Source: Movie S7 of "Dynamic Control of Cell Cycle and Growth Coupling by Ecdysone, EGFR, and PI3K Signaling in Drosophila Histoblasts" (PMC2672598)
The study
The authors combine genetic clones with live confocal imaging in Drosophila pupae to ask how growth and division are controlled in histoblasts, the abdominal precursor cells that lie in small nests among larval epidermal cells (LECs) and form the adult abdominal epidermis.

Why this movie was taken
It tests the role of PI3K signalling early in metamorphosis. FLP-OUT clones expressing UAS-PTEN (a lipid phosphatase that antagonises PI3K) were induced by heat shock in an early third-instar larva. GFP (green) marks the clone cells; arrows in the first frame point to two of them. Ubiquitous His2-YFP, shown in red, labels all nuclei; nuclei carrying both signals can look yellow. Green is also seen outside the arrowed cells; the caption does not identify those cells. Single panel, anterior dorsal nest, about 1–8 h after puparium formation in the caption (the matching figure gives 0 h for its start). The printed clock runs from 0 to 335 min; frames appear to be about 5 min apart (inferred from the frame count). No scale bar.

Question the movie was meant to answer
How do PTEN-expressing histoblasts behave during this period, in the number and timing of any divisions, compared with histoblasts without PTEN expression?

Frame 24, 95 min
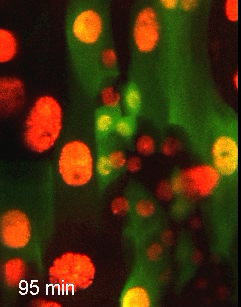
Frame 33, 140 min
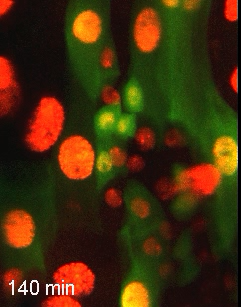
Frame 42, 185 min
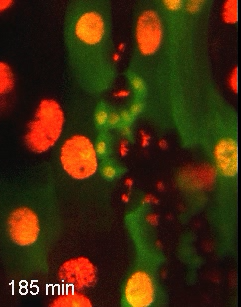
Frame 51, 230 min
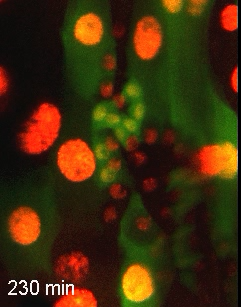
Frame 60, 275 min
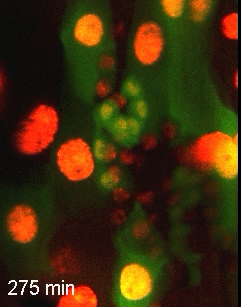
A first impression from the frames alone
Two condensing histoblast nuclei converge into one chromosome array and divide as one. Frames: at about 180 min two separate nuclei lie one above the other near the LEC tip. By 190 min both are condensed and close together. At 200-210 min they form one broad, lobed or ring-like array. At about 220 min two masses separate widely, and by 230 min two nuclei are found where four would be expected. This is also the slowest mitosis of the round. Tracing back through 140, 80 and 60 min on the contact sheets, the pair appears to come from two different first-round mothers: each one's apparent sister lies elsewhere, and one such sister divides normally at about 185 min. That disagrees with the notes' guess that they are sisters. Inference: fusion of neighbouring histoblasts, or a binucleate cell if my trace is wrong, would give a shared spindle and two tetraploid daughters. Overlap in depth with two daughters out of focus is the plain alternative. The lower product stays a fairly large single nucleus until about 320 min, which would fit tetraploidy, but its third division was not clearly overdue.

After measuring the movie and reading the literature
Two sister nuclei converge and divide abnormally
In one pair of sister nuclei in a fly pupa's abdomen, the two come back together at their next division, stay condensed about twice as long as a neighbour, and split into two main nuclei and possibly a small third one, perhaps because the two cells had never fully parted.

What decides this case cannot be tested here: there is no membrane or spindle marker, no stack, and both cells lack GFP. The claim rests on one event. Four other mitoses in the same area at frames 41-43 gave two ordinary daughters.

Two unlabelled histoblast nuclei that divide oddly in round two are sisters. Frame-by-frame tracking takes both to one plate at frame 14, so the first reader's two mothers are wrong. Through interphase they lie 39-45 px apart, with a ridge of the green larval cell between them. From frame 41 the ridge goes and the nuclei converge, from 32 px to about 10 px at frame 47, where the chromosomes look like one lobed ring. The one control sister pair measured stays 35-45 px apart up to frame 41. The array is condensed about 30 min, against about 15 min for a neighbour. It then separates along one axis.

The outcome is not simply two daughters. A dim third nucleus appears at frame 49 beside the lower product, which has a tail pointing at it; another faint object appears below. The main products are not doubled in area or His2 at frame 53, so two tetraploid daughters are not supported.

I favour incomplete separation of sisters and a shared, perhaps three-poled mitosis, at 0.45. Two divisions overlapping in depth remain nearly as likely, at 0.38. Several measurements suit that rival: the ridge until frame 40, a lower mass twice the upper at frame 48, two faint new objects, array His2 only half that of the two nuclei, and ordinary daughters that fade from view nearby. One faded daughter could be the 'third' nucleus.

No opened movie repeats the convergence (0 of 3). S5 has a related event in an unlabelled cell of the arrowed wild-type lineage, followed by eye: a bilobed nucleus becomes a multi-armed array for frames 42-48, then gives two nuclei and a small, dim, perhaps unrelated third. Its His2 is near a neighbour's, so it need not be binucleate. S1 and S4 were weak negatives.

The passages read do not mention either event. Figure 6D skips the S7 stage, and Figure 6B presents the S5 lineage as dividing in synchrony. The proposed sequence is known from human cells, and two-set mitosis from fused fly neuroblasts. What is left as new is one candidate case in histoblasts. The movement and delay are seen; cause, cytoplasm and spindle are untested.

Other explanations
1. Two separate mitoses overlapping in depth, some daughters out of plane. For: two faint new objects at f49-50, the 2:1 masses at f48, ordinary product sizes, other daughters that fade from view, the ridge between the cells until f40. Against: convergence to 10-12 px, not seen in the one control pair; joined ring; both sets delayed together. About 0.38.
2. Bipolar division of a binucleate cell into two tetraploid daughters. For: two main products, lower one 25% larger. Against: no doubling of area or His2 at f53. About 0.07.
3. Condensation without division, A and B parting again. Against: upper mass goes from a broad array to two dots and then a round nucleus, at spacing like C's anaphase (16 then 30 px), with smaller nuclei after. About 0.05.
4. Fusion of neighbours from different mothers. Against: tracked to one mother. About 0.03.
5. Splice, drift or repeated frames. Against: frame differences stay at 5-6.5 through f40-51 and neighbours hold position. About 0.02.

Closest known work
PMC5355243 (opened by keyword), the nearest: in human HBEC and MeT5A cells a cytoplasmic bridge regresses, making a binucleate cell that then divides in a bipolar or multipolar way. Same: the whole proposed sequence. Different: asbestos-treated cultured human cells.
PMC9485224 (opened by keyword): Drosophila neuroblasts acutely fused with ganglion mother cells align two chromosome sets separately, on dual or interconnected multipolar spindles. Same: two sets in one fly cell, live His2A. Different: induced fusion of unlike neural cells.
PMC8967408 (opened by keyword): histoblast proliferation imaged live; no binucleate or failed cytokinesis in the passages returned.
Abstract only: PMC4891019 (cytokinesis regression and multipolar mitosis); PMC4300151 (programmed binucleation in the fly accessory gland).
LEFT AS NEW: at most one candidate case in pupal histoblasts; none was found in searches 17, 18, 27, 28, 35, 36, 39. The mechanism would not be new.

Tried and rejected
Two mothers: rejected by tracking. Exactly two products: not secure. Tetraploid products: area and His2 not doubled at f53. Splice at f40-51: not seen. His2 sums as proof of three products: dropped, since the array reads only half of A+B. S5 as an exact repeat: rejected, because it starts from one bilobed nucleus with His2 near a neighbour's (685 against 637 at f41). GFP mixing as a fusion test: impossible, both cells unlabelled. Third-round delay as a ploidy test: not usable; the lower product is still in interphase at f68, but it was born 30 min late and the film ends at f72, and the upper product is lost at f67. S1 and S4: no clear second case by eye.

